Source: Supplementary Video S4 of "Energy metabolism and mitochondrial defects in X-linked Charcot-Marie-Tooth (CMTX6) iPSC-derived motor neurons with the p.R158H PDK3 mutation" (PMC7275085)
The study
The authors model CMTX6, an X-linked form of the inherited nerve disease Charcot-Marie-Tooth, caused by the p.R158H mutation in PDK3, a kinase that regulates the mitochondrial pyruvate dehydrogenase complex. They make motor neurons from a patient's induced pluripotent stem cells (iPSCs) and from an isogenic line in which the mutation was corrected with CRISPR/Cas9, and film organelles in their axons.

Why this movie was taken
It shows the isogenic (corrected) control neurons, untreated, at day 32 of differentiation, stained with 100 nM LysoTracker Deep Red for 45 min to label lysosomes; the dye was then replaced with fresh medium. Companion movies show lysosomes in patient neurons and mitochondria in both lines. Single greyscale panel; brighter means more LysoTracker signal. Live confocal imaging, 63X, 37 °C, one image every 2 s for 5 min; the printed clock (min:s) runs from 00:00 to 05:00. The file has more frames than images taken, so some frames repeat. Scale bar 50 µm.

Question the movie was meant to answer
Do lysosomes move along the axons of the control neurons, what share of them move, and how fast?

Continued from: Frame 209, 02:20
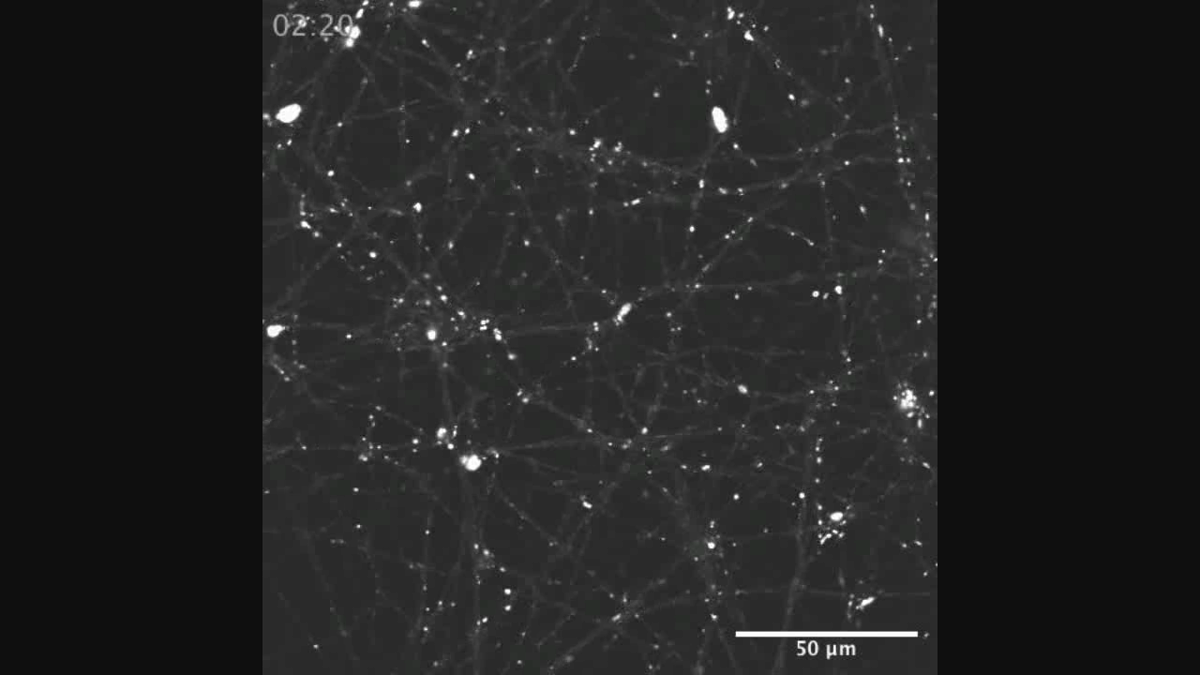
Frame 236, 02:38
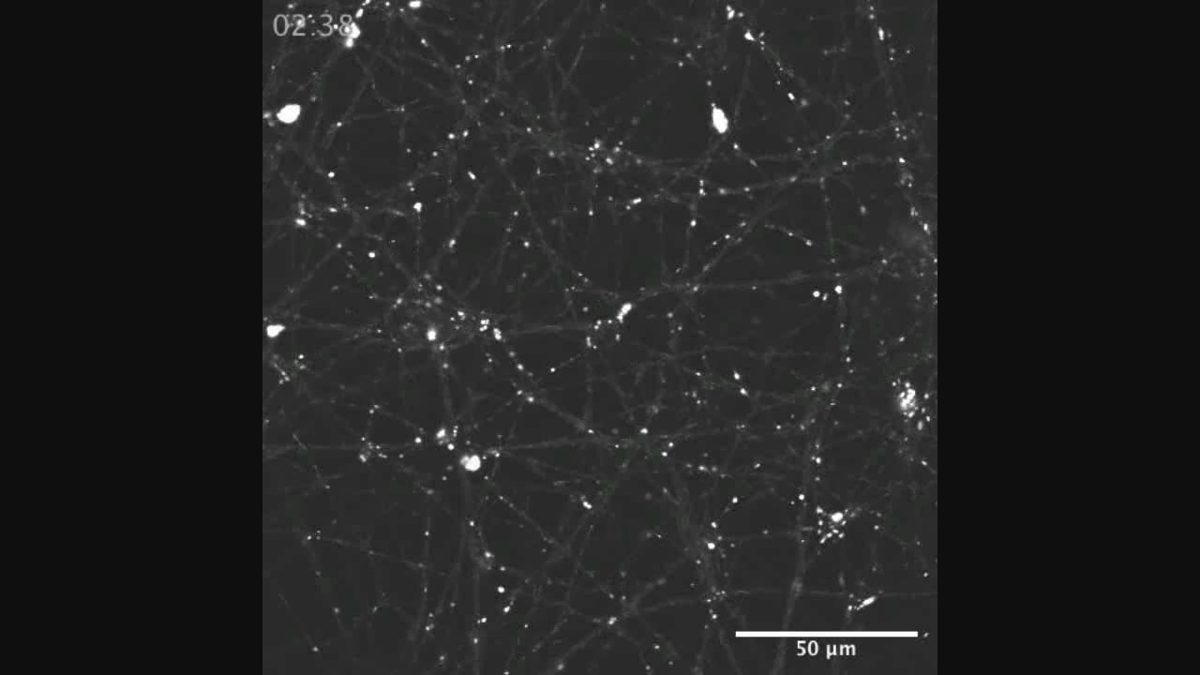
The control axons sustain one long lysosome run beside slower, pause-interrupted traffic. On the neurite leading toward the lower-left acidic body, the rightward punctum covers another 20 µm or so, close to 1.1 µm/s, dimming briefly on the way and slowing at the end. It has now travelled nearly 40 µm in one direction, which diffusion cannot explain.

Between the central-left cluster and the bright body at mid-field, a punctum barely creeps until about 02:28, then moves down and left at roughly 0.5 µm/s, covering 6–7 µm in total by 02:38. Further left, another sets off after about 02:22 and travels some 7–8 µm down and left by 02:32, near 0.8 µm/s. These gradual, one-way shifts fit motors pulling intermittently or against resistance.

On the neurite running down from the central-left cluster, the compact body stretches after about 02:30 and comes apart into two puncta, the outer one moving about 3 µm away from the cluster. The earlier close contact was therefore not a stable fusion.

Right of the field's middle, an elongated organelle becomes two puncta about 5 µm apart by 02:38, through either fission or separation of neighbours. The large acidic bodies remain parked.

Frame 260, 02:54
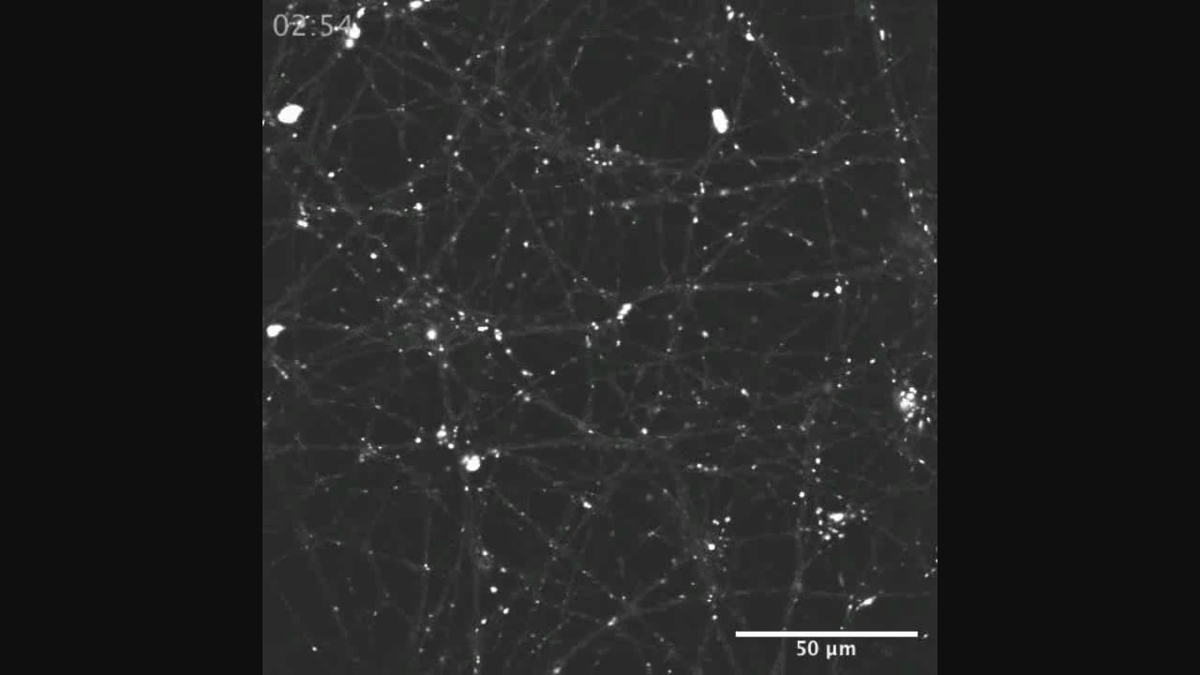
The control axons now show the full range of lysosome behaviour side by side: running, creeping and waiting. Below and right of the bright body at mid-field, one punctum appears by 02:38 and runs leftward without a stop, covering about 30 µm by 02:52. At about 2 µm/s it is among the fastest here, and at a speed sustained for 14 s it was almost certainly carried by motors along a microtubule.

Right of the field's middle, the upper of the two puncta that had just come apart travels up and left about 14–15 µm by 02:54. It moves at only about 0.5 µm/s until 02:44, then at 1–1.5 µm/s, while its partner stays put. Two organelles leaving one compact body supports separation, by fission or from neighbours, over a brief flicker.

In the lower left, the rightward punctum pauses until about 02:44, then goes on for some 12–13 µm, passing another lysosome that climbs a crossing neurite and stops there.

The punctum that ran down and left before 02:38 has now paused. In the upper middle, an elongated bright organelle loses its compact form by 02:54, through dispersal or defocus. The large acidic bodies remain parked.

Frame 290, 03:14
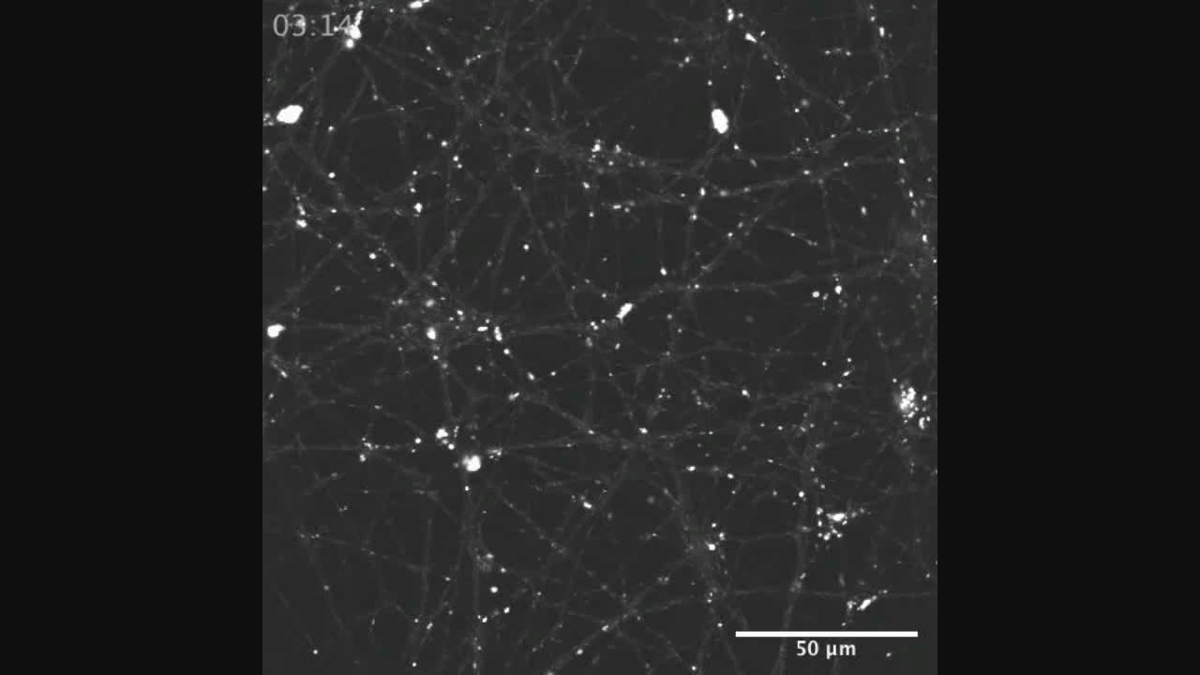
The control axons keep one lysosome running for the whole interval. This is the upper punctum of the pair that separated right of the field's middle. It heads obliquely up and left, past the mid-field acidic body, covering about 20 µm in 20 s, close to 1 µm/s on average, and about 40 µm since it left its partner. Its pace varies: it slows to about 0.6 µm/s around 03:04–03:06, picks up again by 03:10, then eases by 03:14.

The first slowdown falls where its path crosses the neurite leading right from that body, yet the lysosome continues on its original line. It was probably travelling in a separate axon crossing over or under. The slowing could reflect brief crowding or opposing motors. Persistent directed travel of this kind cannot be explained by diffusion.

A second lysosome leaves the neurite below the central-left cluster at about 02:56 and runs down and right, apparently about 30 µm by 03:12, near 1.9 µm/s. Its path brings it alongside two parked puncta at 03:10 without holding it. Most other puncta around that cluster shift little, and the large acidic bodies stay parked. Fast carriage and stalled cargo therefore still coexist.

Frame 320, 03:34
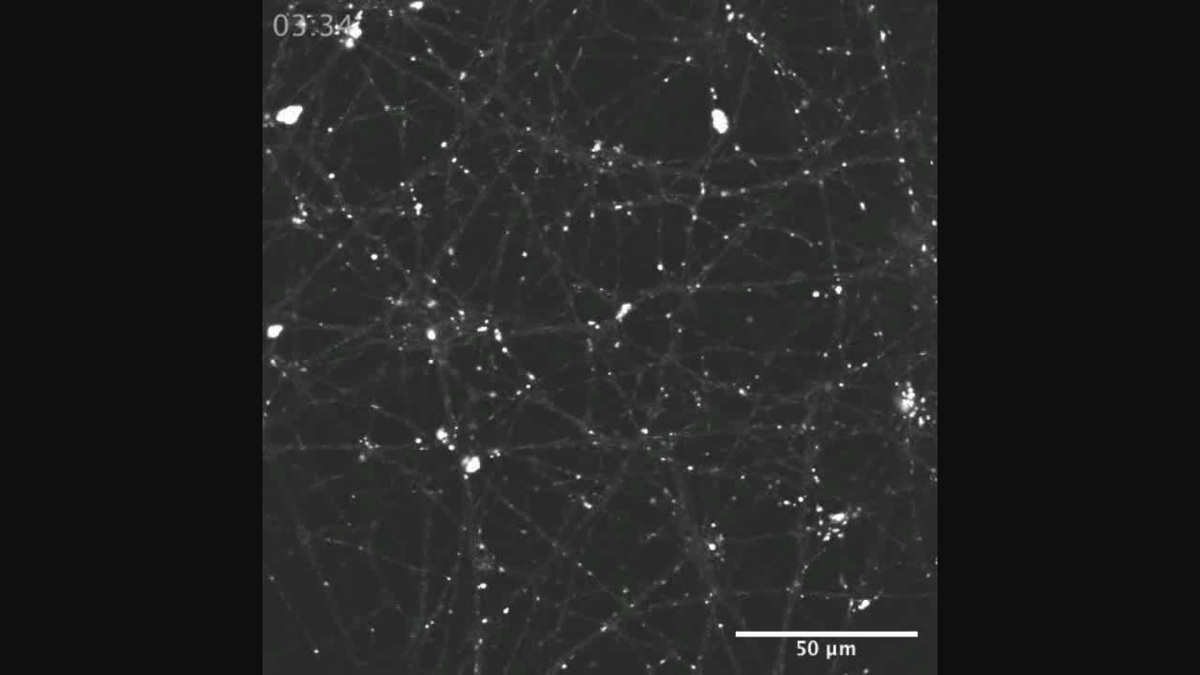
The control axons bring one long lysosome run to a halt while launching others, so carriage passes between organelles rather than stopping along the neurite. The punctum that crossed above the mid-field acidic body adds only about 1–2 µm by 03:20, then stays parked well short of any bright cluster. Its motors probably disengaged or met an anchor, without needing a crowd of cargo.

Higher up, left of the midline, a punctum barely moves until about 03:22, then runs down and slightly left, covering roughly 12 µm by 03:34, near 1.2 µm/s. That resembles earlier motor-driven runs.

Between the central-left cluster and the mid-field body, the punctum that had paused since its run before 02:38 restarts after 03:20. It moves about 4 µm down and left, near 1 µm/s, waits beside a parked elongated organelle from about 03:24 to 03:30, then passes it and goes on toward another parked punctum by 03:34. Stopping was reversible here, and meeting a parked organelle delayed the lysosome without capturing it. The large acidic bodies stay parked.

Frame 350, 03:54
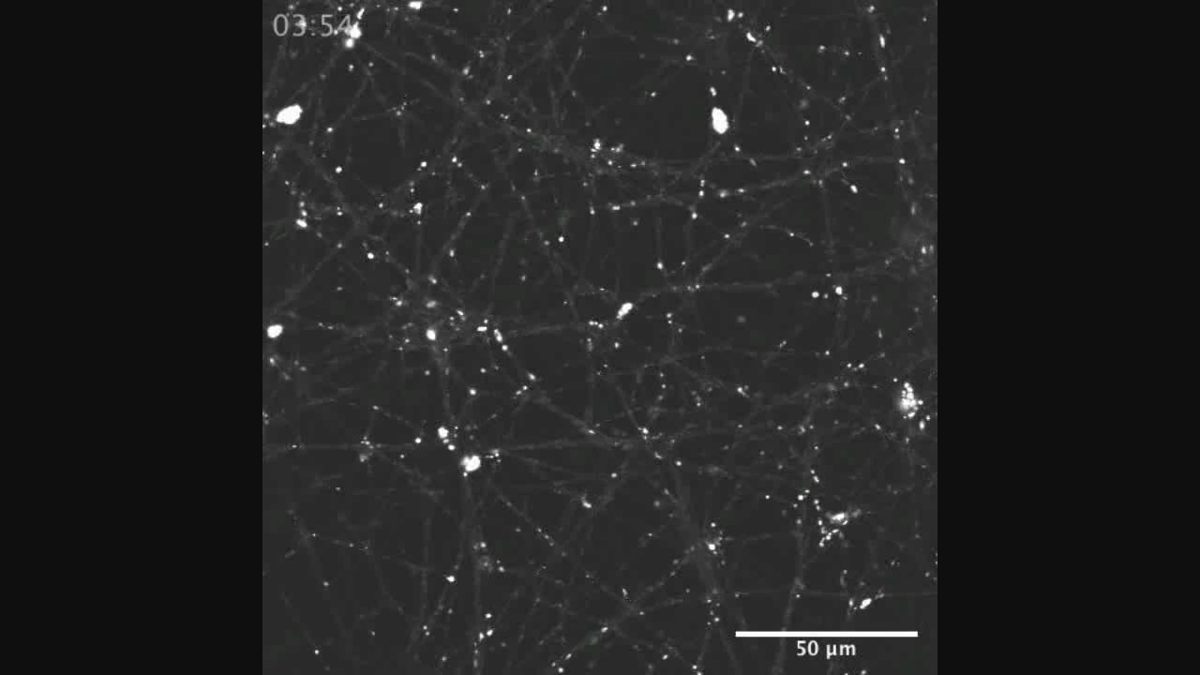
The control axons let another waiting lysosome run, while a second one advances in two bursts. Below the large acidic body in the lower left, a bright punctum beside a vertical neurite only creeps until about 03:44. It then moves left, covering roughly 6–7 µm by 03:50 at up to about 1.4 µm/s, and mostly stops. Its path leads away from the vertical neurite, so it was probably riding a thinner axon crossing there, although a turn into a branch is possible.

Further right, a dimmer punctum goes the opposite way. It moves at about 1 µm/s from 03:38 to 03:42, hesitates, and runs again until 03:50, about 10 µm in all, then parks. Its slow average therefore comes from the pauses more than from slow movement, as expected if motors engage and let go.

The dense cluster at the far right keeps its overall form, with no clear net loss of lysosomes. The large acidic bodies stay parked, and the punctum that crossed above the mid-field body remains paused.

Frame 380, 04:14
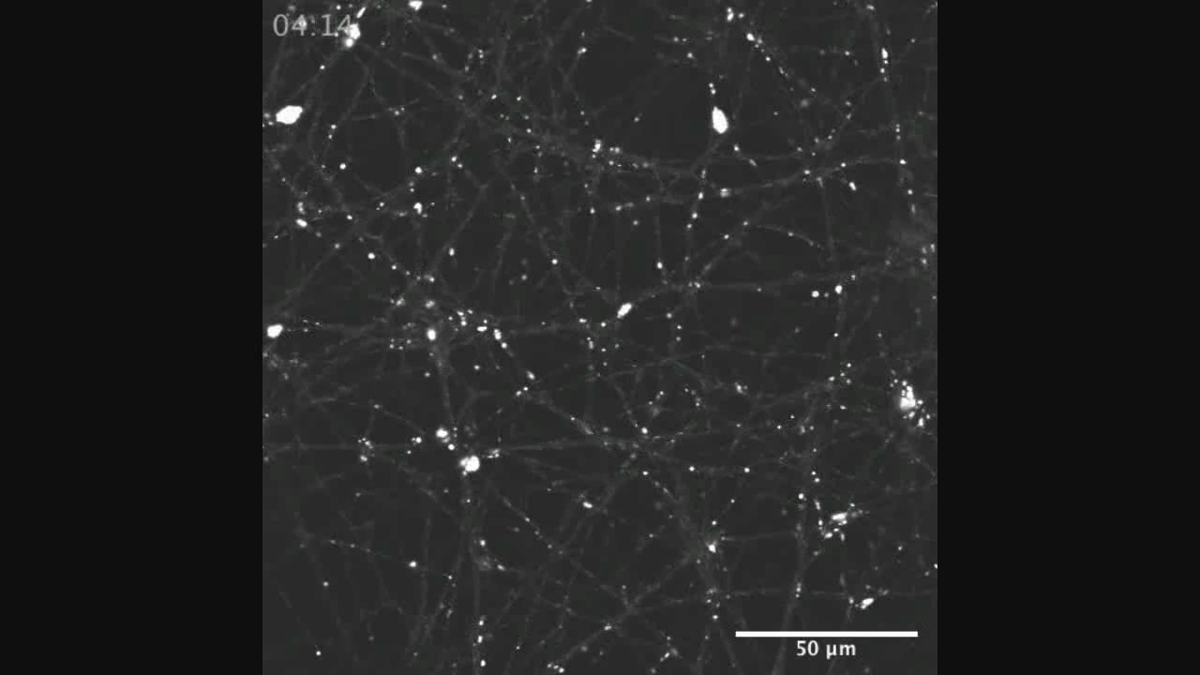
The control axons restart lysosomes that had paused, so a stop here is often temporary rather than the end of a trip. The bright punctum below the lower-left acidic body, which had mostly stopped by 03:50, resumes and travels left and slightly up by about 11 µm. It keeps a steady 0.5–1 µm/s until about 04:10, slows, and settles by 04:14. A second leg in the same direction suggests that the same type of motor has re-engaged.

Above and left of the mid-field acidic body, another punctum stays parked until about 04:08, then heads down and slightly left, reaching roughly 1.2 µm/s and covering about 6 µm in all. It is probably the lysosome that ran in that direction before 03:34.

Below the central-left cluster, a third punctum moves up and left at about 1 µm/s until 04:00, then slows and becomes hard to follow. Near the top of the field, a fourth runs downward about 23 µm by 04:08, near 1.7 µm/s. The large acidic bodies and the punctum parked above the mid-field body's neurite stay put, so longer-lived anchoring persists alongside these brief pauses.

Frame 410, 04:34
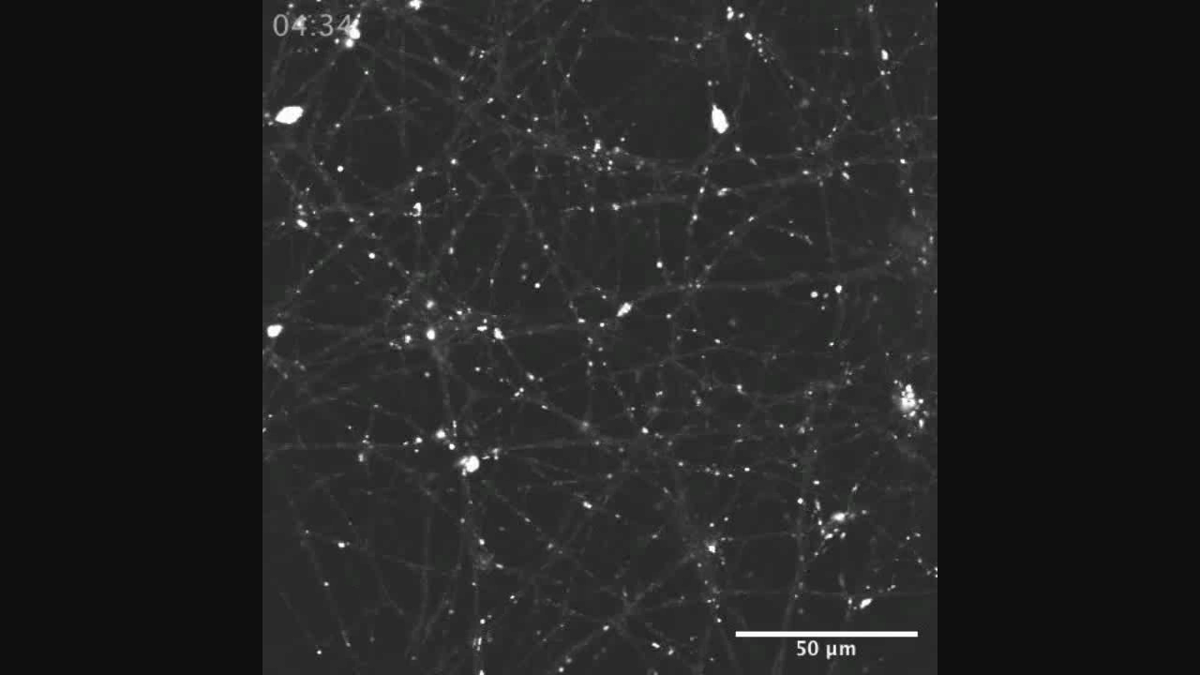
The control axons restart the same lysosome yet again, and this time it makes its longest leg. The bright punctum below and left of the lower-left acidic body waits until about 04:16, then runs left and slightly up, covering roughly 20 µm by 04:34. It starts slowly, speeds up to about 1 µm/s by 04:24, and keeps near 1.2–1.5 µm/s afterwards. Three one-way legs separated by pauses, all in the same overall direction, strengthen the idea that one motor type dominates on this organelle and that pauses interrupt a trip without reversing it.

Above and left of the mid-field acidic body, the punctum that restarted after 04:06 continues down and left by about 8–9 µm in short advances, with almost no movement between 04:24 and 04:26. Its average is only about 0.4 µm/s, probably from intermittent engagement or resistance.

The punctum parked above the neurite leading right from that body, like the large acidic bodies, still does not move, so these organelles may be held by more durable anchoring.

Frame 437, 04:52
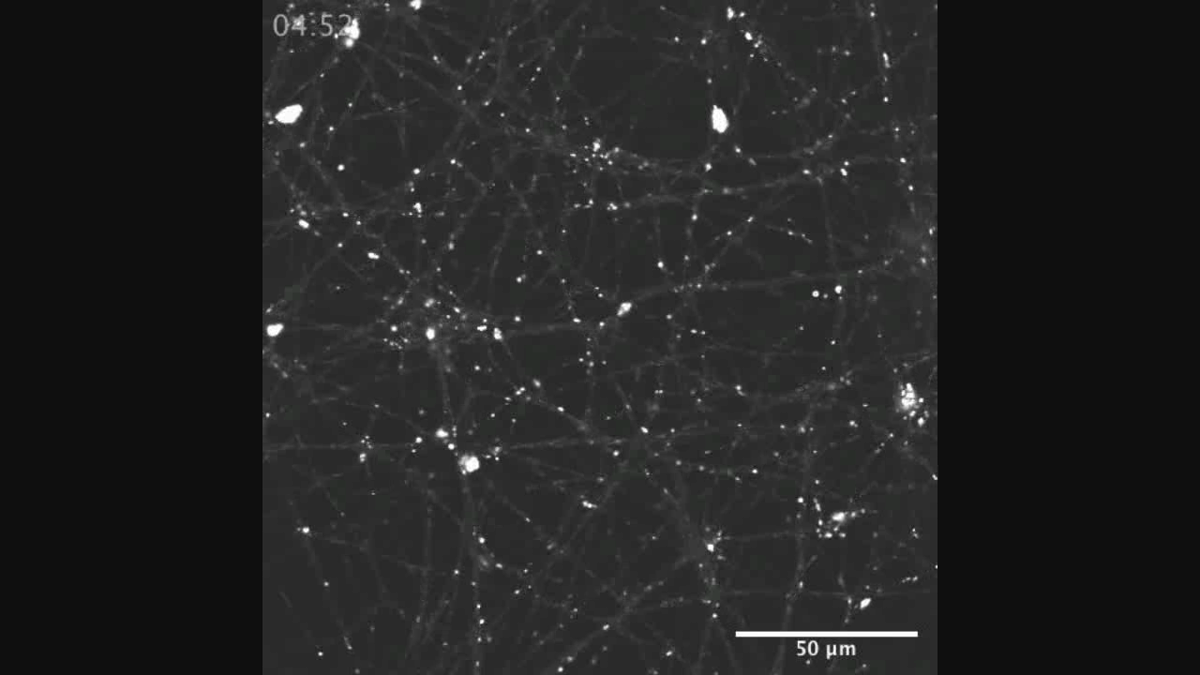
The control axons bring one moving lysosome to a parked one, so a stationary organelle can become a meeting point. Above and left of the central-left cluster, a punctum visible by 04:40 travels up and left for about 7 µm at roughly 0.6 µm/s. It lies end to end with the long-parked bright punctum by 04:46–04:48, and only one slightly elongated body is resolved by 04:52. Docking or fusion is possible, but overlap below the resolution limit is equally so.

The lysosome that made the three leftward legs keeps its course. It covers about 6 µm by 04:42, pauses until 04:48, then adds about 3 µm more, further supporting one dominant motor type interrupted by pauses. Above and left of the mid-field acidic body, the slow punctum continues down and left for about 10 µm, mostly after 04:42, so it too has not reversed.

The large acidic bodies, and the punctum parked above the neurite leading right from the mid-field one, remain anchored.

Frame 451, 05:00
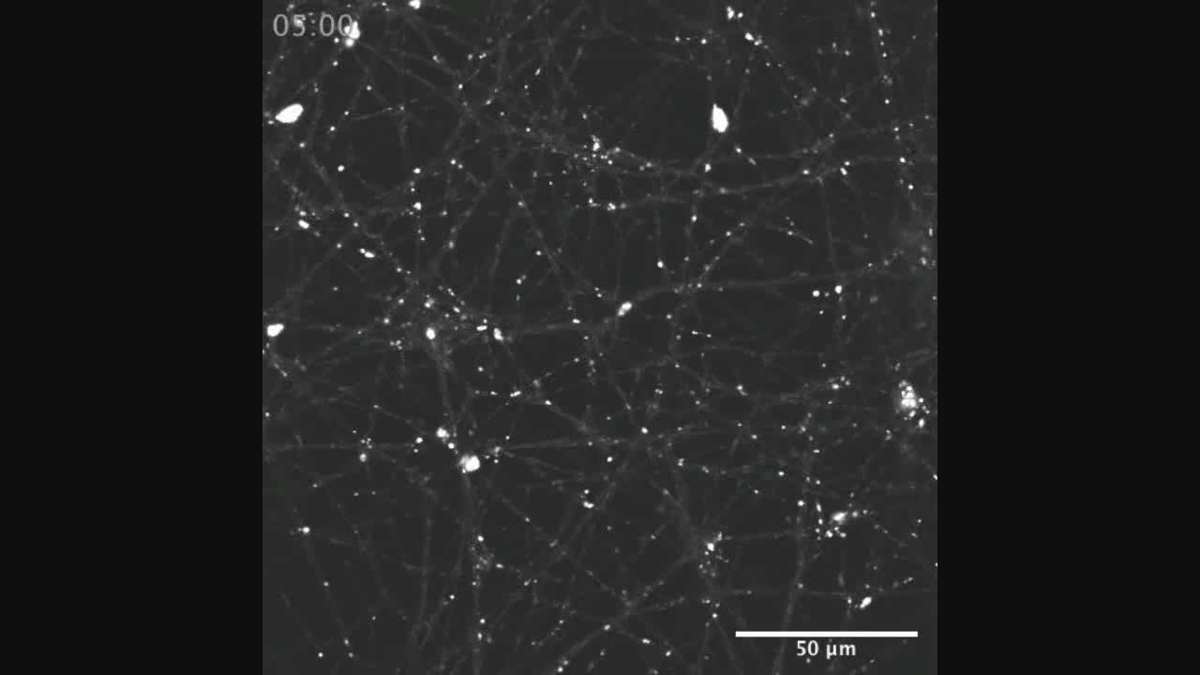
The control axons are still dispatching lysosomes as the recording ends. Below and right of the mid-field acidic body, a punctum appears to move about 7 µm rightward, mostly after 04:56, averaging near 0.9 µm/s. Further left, a second punctum creeps some 2–3 µm down and left, so fast and slow carriage still coexist, probably reflecting differences in motor engagement or resistance.

The elongated body formed where one lysosome met a parked one does not stay single. It becomes wider by 04:54–04:58, and by 05:00 a punctum stands clear on its far side, up and left. One organelle has probably slid past or left the other, which favours contact or overlap over complete fusion, though exchange of contents during contact cannot be excluded.

The large acidic bodies and the punctum above the mid-field neurite stay anchored to the end. Across five minutes, these corrected axons move a minority of lysosomes at any moment in pause-broken runs, commonly near 0.4–1.5 µm/s and occasionally about 2 µm/s. The minority changes membership: most bright puncta no longer hold the places they had at the start. Without identified somata, transport direction stays unknown.

